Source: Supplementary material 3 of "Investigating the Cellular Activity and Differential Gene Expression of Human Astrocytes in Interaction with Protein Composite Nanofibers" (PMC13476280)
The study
The authors electrospin nanofibers from polycaprolactone (PCL), alone or blended with soy protein isolate (SPI) and/or collagen, collected as random or aligned mats, and test viability, cell cycle, migration and gene expression of cultured human fetal astrocytes on them.

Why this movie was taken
It is one of four migration recordings. The caption gives it as astrocytes on aligned SPI/PCL fibers; no label in the frames confirms this, so the fiber arrangement is unsure. Cells grew on the fibers for two days, then were labelled live with Alexa Fluor 488 wheat germ agglutinin, shown here in grayscale (bright = label). The fibers are not labelled. Single panel, widefield fluorescence, 37 °C with CO2. Coloured dots and lines are tracking overlays: each dot marks a tracked cell's current position and its line the path so far; colours only distinguish tracks, and some are reused. The methods state one image every 5 min for 3 h; the file has 36 frames. No clock or scale bar is shown.

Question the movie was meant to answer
How do the astrocytes move on this fiber substrate, in what directions and how far?

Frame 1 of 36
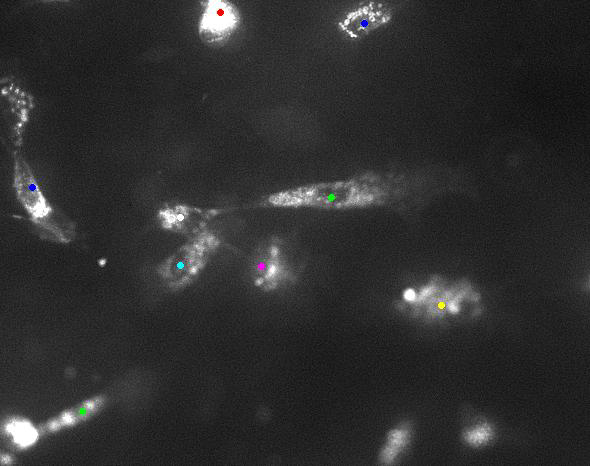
These are human fetal astrocytes two days after seeding on electrospun fibers, and the experiment asks how they travel over that scaffold. In general, an astrocyte crawls by pushing out an actin-driven process, anchoring it through integrins and pulling its body and nucleus after it with actomyosin. Fibers can steer this by limiting where adhesions form, and soy protein probably makes PCL easier to adhere to. Wheat germ agglutinin binds sialic acid and N-acetylglucosamine on surface glycoproteins. Here much of it appears as granules around a dark, probably nuclear area, so the cells have probably already taken label into endosomes and lysosomes.

The cells are sparse and differ in state. The central astrocyte is strongly elongated, with a faint, blurred far end and a thin process running toward a smaller, compact neighbor. Another astrocyte is stretched into a spindle with a granule-filled trailing or leading extension. Others are short, and a few are rounded and very bright, perhaps poorly attached, dividing or dying. Several cells are blurred, consistent with different depths in the mat. Long axes point in several directions, so cell shape alone does not reveal one shared fiber axis. No paths exist yet, so polarity and motility remain unknown.

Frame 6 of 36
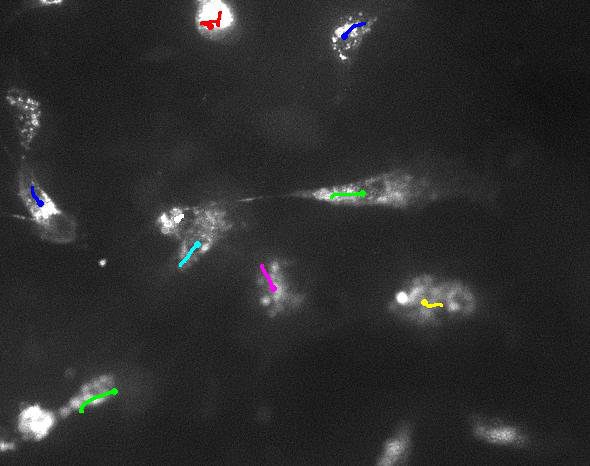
The astrocytes are migrating, each mostly persistent in its own direction over a nominal 25 minutes, while a fixed bright speck holds still, so this is not stage drift. The central astrocyte advances steadily toward its broad, faint end by roughly a quarter of its visible body length. Its rear tapers and the thin process behind it lengthens, so that process is a trailing tail rather than a probe toward the neighbor. Probably adhesions hold the tail while actomyosin moves the nucleus and granules forward.

The spindle cell likewise moves away from its granule-filled extension, now clearly at the rear, behind a broad, thin front that is probably a lamella. Another cell spreads against the compact neighbor, which stays put, as its nuclear region moves forward. The lower astrocyte advances with the rounded bright body following, perhaps towed through their narrow connection.

The bright upper cell only jitters, and the clumped granular cell barely shifts. The headings still show no common axis.

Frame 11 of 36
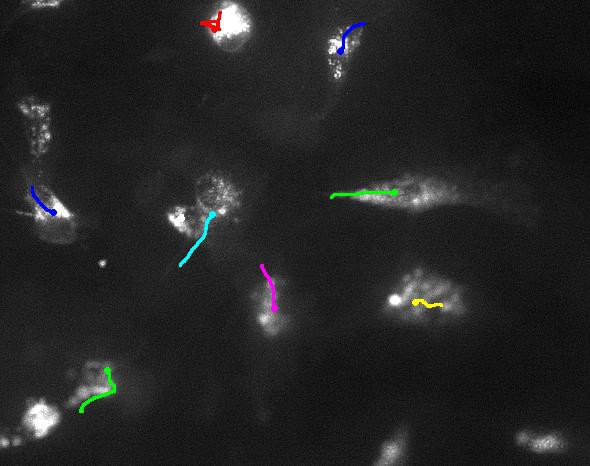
The astrocytes keep crawling, and two finish or change a step of the migration cycle. The central cell releases its trailing tail: the thin process, already free of the neighbor, is withdrawn within about two frames, and the rear of the body jumps forward while still tapered. The body centre advances about as far as in the previous interval, so the tail probably offered little drag, while its faint front extends farther ahead.

The cell beside the compact neighbor draws in its rear and gathers into a rounder body around its dark nuclear region. The lower astrocyte abruptly turns toward the central cells and shortens. Its link to the bright rounded body thins as that body lags, which weakens my towing idea.

In the left spindle cell, the bright region moves up behind a nearly stationary lamella, and the granular mass behind follows. The upper right astrocyte curves toward a thin process, probably its leading one. An untracked astrocyte in the lower right, compact at the start, has stretched and now runs about as fast as the central cell and nearly parallel to it. Taken together, the turns and divergent headings still argue against strict guidance by one fiber axis.

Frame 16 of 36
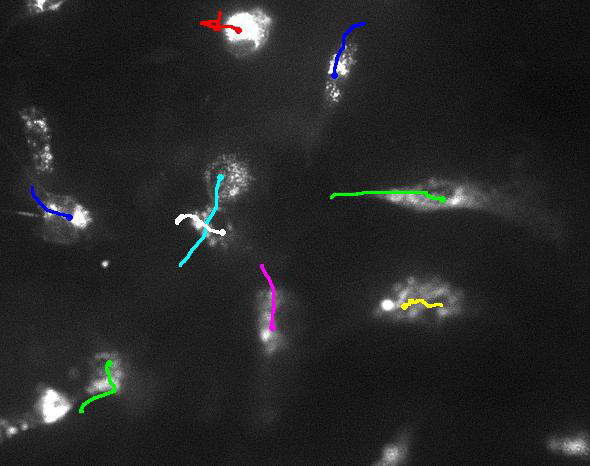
Some astrocytes that had looked stationary now shift. The compact cell stretches out into the space its neighbor is leaving, while that neighbor, still rounded, heads away in a different direction. Their parting could reflect contact repulsion, but one encounter cannot show that. The bright upper cell steps aside by about half its width and then, by frame 14, holds much steadier than in its earlier jitter. It may have gained a firmer hold, which would make it viable rather than dying, but passive resettling is also possible.

The central astrocyte keeps nearly its pace without its tail. Its dark nuclear region travels forward with the granules while the faint front lengthens and bends, so its path may soon curve. The upper right cell follows its thin process, which strengthens the reading of it as leading. The untracked runner in the lower right reaches the field's edge.

In the left spindle cell, the bright granules swing around the pale disc toward a new side, opposite a thin, straight tail. A separate dark area, probably the nucleus, lies among the granules, so the stationary disc is still best read as a flat lamella with a rounded rim that the body is now steering past. The lower astrocyte nearly stalls and its link fades, yet the bright body becomes angular and closes in, so it probably crawls on its own.

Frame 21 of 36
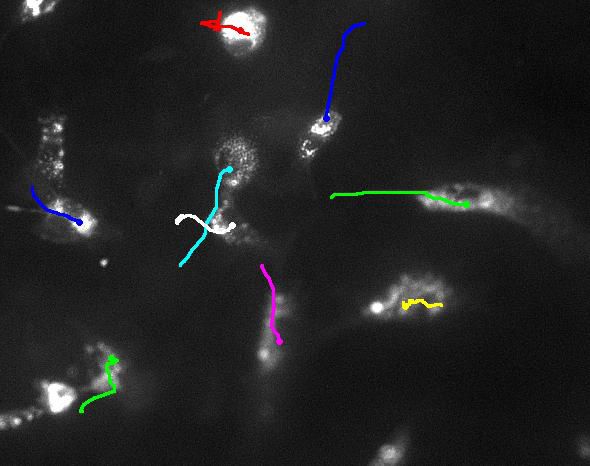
The astrocytes now differ more in speed. The upper right cell travels fastest, its compact granular body following the thin process with little change in length, as if front protrusion and rear retraction were well matched. The central astrocyte advances more slowly, but its rear catches up and its body begins to tilt toward the curved front, so the front probably sets the heading before the nucleus follows.

The rounded neighbor slows and veers, while the compact cell extends granules away from it. Granules still bridge the two, weakening contact repulsion as an explanation, though this may be a trailing process or simple overlap. The untracked runner has left the field.

The clumped granular cell creeps toward the side of its bright globule, which leads on a narrow neck, probably as a large vesicle or attached debris. Its granular body has followed that way since the start, so this is slow migration rather than a lone protrusion. The lower bright body shows a small dark center, perhaps its nucleus or a vacuole, supporting a separate cell. The bright upper cell holds its new position; the small reversal of its marker is not matched by a clear movement of the cell.

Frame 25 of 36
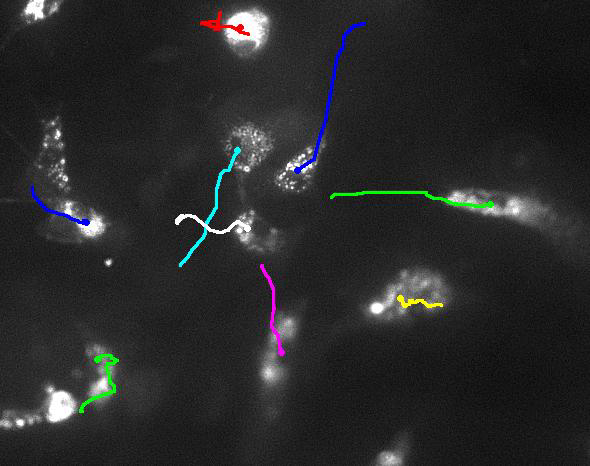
The paired astrocytes keep separating, and the upper right astrocyte changes gait. As the rounded cell moves away from the compact one, their granular bridge thins to a faint strand, which favours a stretched trailing process over simple overlap. The compact cell also shifts away, with its granules around a dark, probably nuclear area.

The upper right cell loses its visible leading process, and its two granule clusters merge around the nuclear region in a broader body that advances less in the last step. Its front has probably spread into a wider contact. The sharp kink in its path partly reflects where the cell was marked.

The central astrocyte advances with front and rear matched. Its body axis has swung about 7° in this interval toward the bent front, so the front does appear to steer the body, although the marked path looks straight. The lower astrocyte doubles back. The bright body beside it keeps its small dark center, which is smaller than the nuclear areas of nearby cells, so a vacuole remains possible.

The left spindle cell gains almost nothing: fixed marks across the field shift together by nearly as much as its marker, so most of that step is movement of the whole sample.

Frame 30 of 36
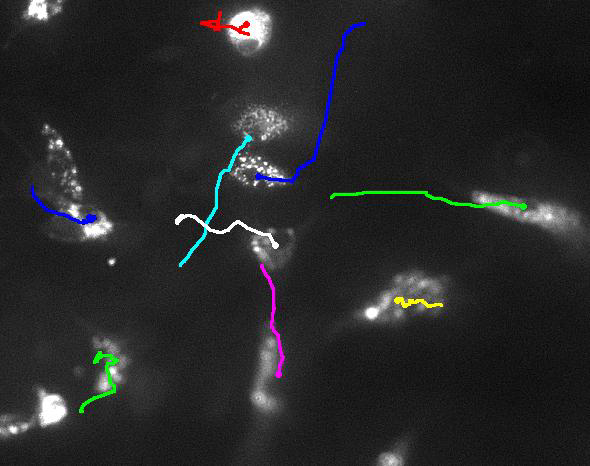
The upper right astrocyte turns sharply without stopping: its broadened phase was a modest slowing, not a settled contact. Over about two frames its granular body swings sideways, then stretches and crawls at roughly a right angle to its long earlier run, into the gap between the separating pair. A new protrusion probably won over the old front. It turns toward other cells, so contact repulsion does not explain its choice.

The rounded cell flattens and keeps moving off as the newcomer arrives close against it, while the compact cell travels the other way, its granules gathered behind a dark, probably nuclear disc. The strand between them fades from view just as the newcomer's front reaches it, around frames 28 to 29; it probably retracted or broke, or the bright newcomer hides part of it.

The central astrocyte keeps its pace while its body tilts a little further toward its front. The astrocyte below the compact cell draws its two granule clusters into one slender column as it advances. The clumped granular cell barely creeps, the lower astrocyte starts away from the bright body again, and the bright upper cell stays in place. Persistent runs and a sharp turn again argue against one controlling fiber axis.

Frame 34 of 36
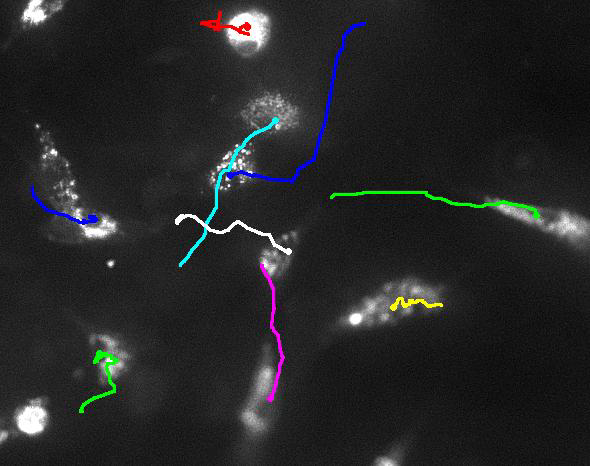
The astrocytes now show different steps of migration out of phase with one another. The upper right cell keeps crawling along its new heading and crosses ground the rounded cell left earlier, so its turn has held. Its granular body pivots obliquely as it goes, probably around shifting adhesions. The rounded cell stays flat and curves away.

The clumped granular cell speeds up from its long creep: its body narrows and elongates behind the leading bright globule, and its center moves the same way even though its marker lags. The left spindle cell also lengthens more than it travels, its two ends drifting apart. Its rear granular mass surrounds a pale area of its own, so it may be a second, overlapping astrocyte rather than a trailing extension. The lower astrocyte draws its lower granules into its body while its far edge advances little, consistent with rear contraction.

The bright body rounds up and shifts away from that astrocyte, toward the granular neighbor leaving the field, which might be pulling it. The central astrocyte and the slender cell below the compact one continue forward, so persistent movement still coexists with reshaping in place.

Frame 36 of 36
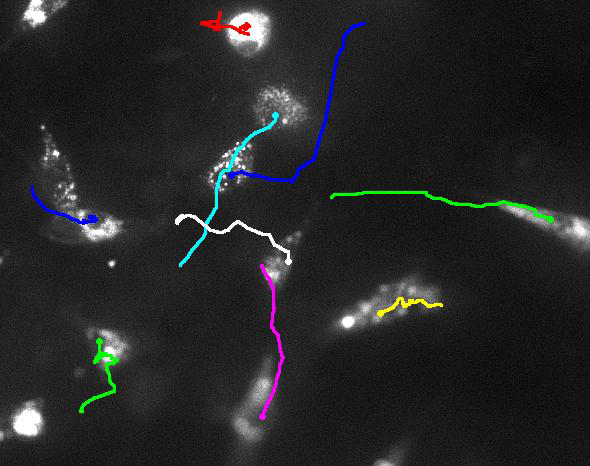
The astrocytes end the recording still crawling at unequal rates. The clumped granular cell keeps up its faster advance, its narrowing granular body following the bright globule that has led it throughout. The lower astrocyte gathers its lower granules into a compact body and shifts slightly farther from the bright rounded body, as expected if its rear contraction finally yields movement. In the left spindle cell, or pair of overlapping cells, the rear tip draws slightly inward, ending its stretch, while the upper right cell nearly stalls in the gap.

The central astrocyte continues along its gently curved course as its front leaves the field, having covered more than a third of the field's width. The slender lower cell, rounded cell and upper right cell also travel far, but along different lines, while the bright upper cell gains little. So motility persists, yet these paths show no shared fiber axis; unseen fibers could still guide cells locally.

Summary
In general, astrocytes crawl by repeating front protrusion, adhesion, forward movement of the body and rear release. The wheat germ agglutinin granules, probably internalised label, reveal mainly body movement. By frame 11 (nominally 50 min), the central astrocyte had advanced steadily and withdrawn its thin tail without speeding up. From about frame 16 (75 min) its body swung gradually, by about 20°, toward a front that had already bent, and it was still advancing at frame 36 (175 min), slowing slightly late. Two touching astrocytes moved past each other and had largely separated by frame 21 (100 min), linked by granules that thinned to a strand and faded from view around frame 29. The upper right astrocyte ran persistently, widened around frame 25 (120 min), then turned sharply without stopping and held its new heading. The clumped granular astrocyte crept the same way throughout, then elongated and sped up after frame 30 (145 min). The lower astrocyte turned and doubled back, while the rounded, bright upper cell shifted once, by frame 14 (65 min), and then stayed. An untracked astrocyte in the lower right ran out of the field by about frame 20. No tracked cell visibly divided. Adhesion and contractility remain inferred.

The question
The movie answers this partly. Frames 11, 21 and 36 show single-cell migration at unequal rates and in divergent directions. Net displacement was about 37% of the field width for the central cell, 34% for the upper right cell, 30% for the rounded neighbour and 25% for the slender cell. The compact cell covered about 20%, the three slow crawlers 10 to 12%, and the bright upper cell about 5%. The tracks fall between two extremes, some lying close to the central cell's line and others steeply across it: their axial alignment is only about 0.2, where 1 means parallel. In the companion recording captioned aligned collagen/SPI/PCL it is 0.96, so such guidance is easy to see when present. In other work, astrocytes also extend along aligned PCL fibers (PMC11946388). Uniform guidance is therefore not evident here. Either these fibers steer poorly, or the mat is not aligned in this field; the companion captioned random collagen/SPI/PCL is also strongly aligned (0.98), so captions may not match the mats. Few cells were tracked, and unseen fibers could steer them locally. Without a scale bar, absolute distance is unknown. Fixed marks shifted together by about 1% of the field width between frames 21 and 30, so displacements that small are uncertain.

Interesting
The central astrocyte lost its tail by frame 11 without a clear change in pace. The tail may have carried little adhesive load. I am moderately sure of the event, but not of its mechanics; laser-cutting tails while imaging paxillin and measuring speed would test this.

The upper right astrocyte broadened, then turned nearly at right angles between frames 25 and 28 and entered ground between the separating cells, where the strand linking them vanished as it arrived. The turn is clear. Its cause could be a fiber crossing, attraction to cells or their deposited matrix, or spontaneous repolarisation. Imaging fibers alongside an actin reporter, and comparing turns near and far from cells, could separate these.

The clumped astrocyte's bright globule led its slow movement from frame 1 to frame 36. It could be a large endocytic vesicle, an adhering fragment or surface debris merely carried along; a polarity role is speculative. Lysosomal labelling and confocal sections would show its identity, and many such cells would show whether it predicts heading.

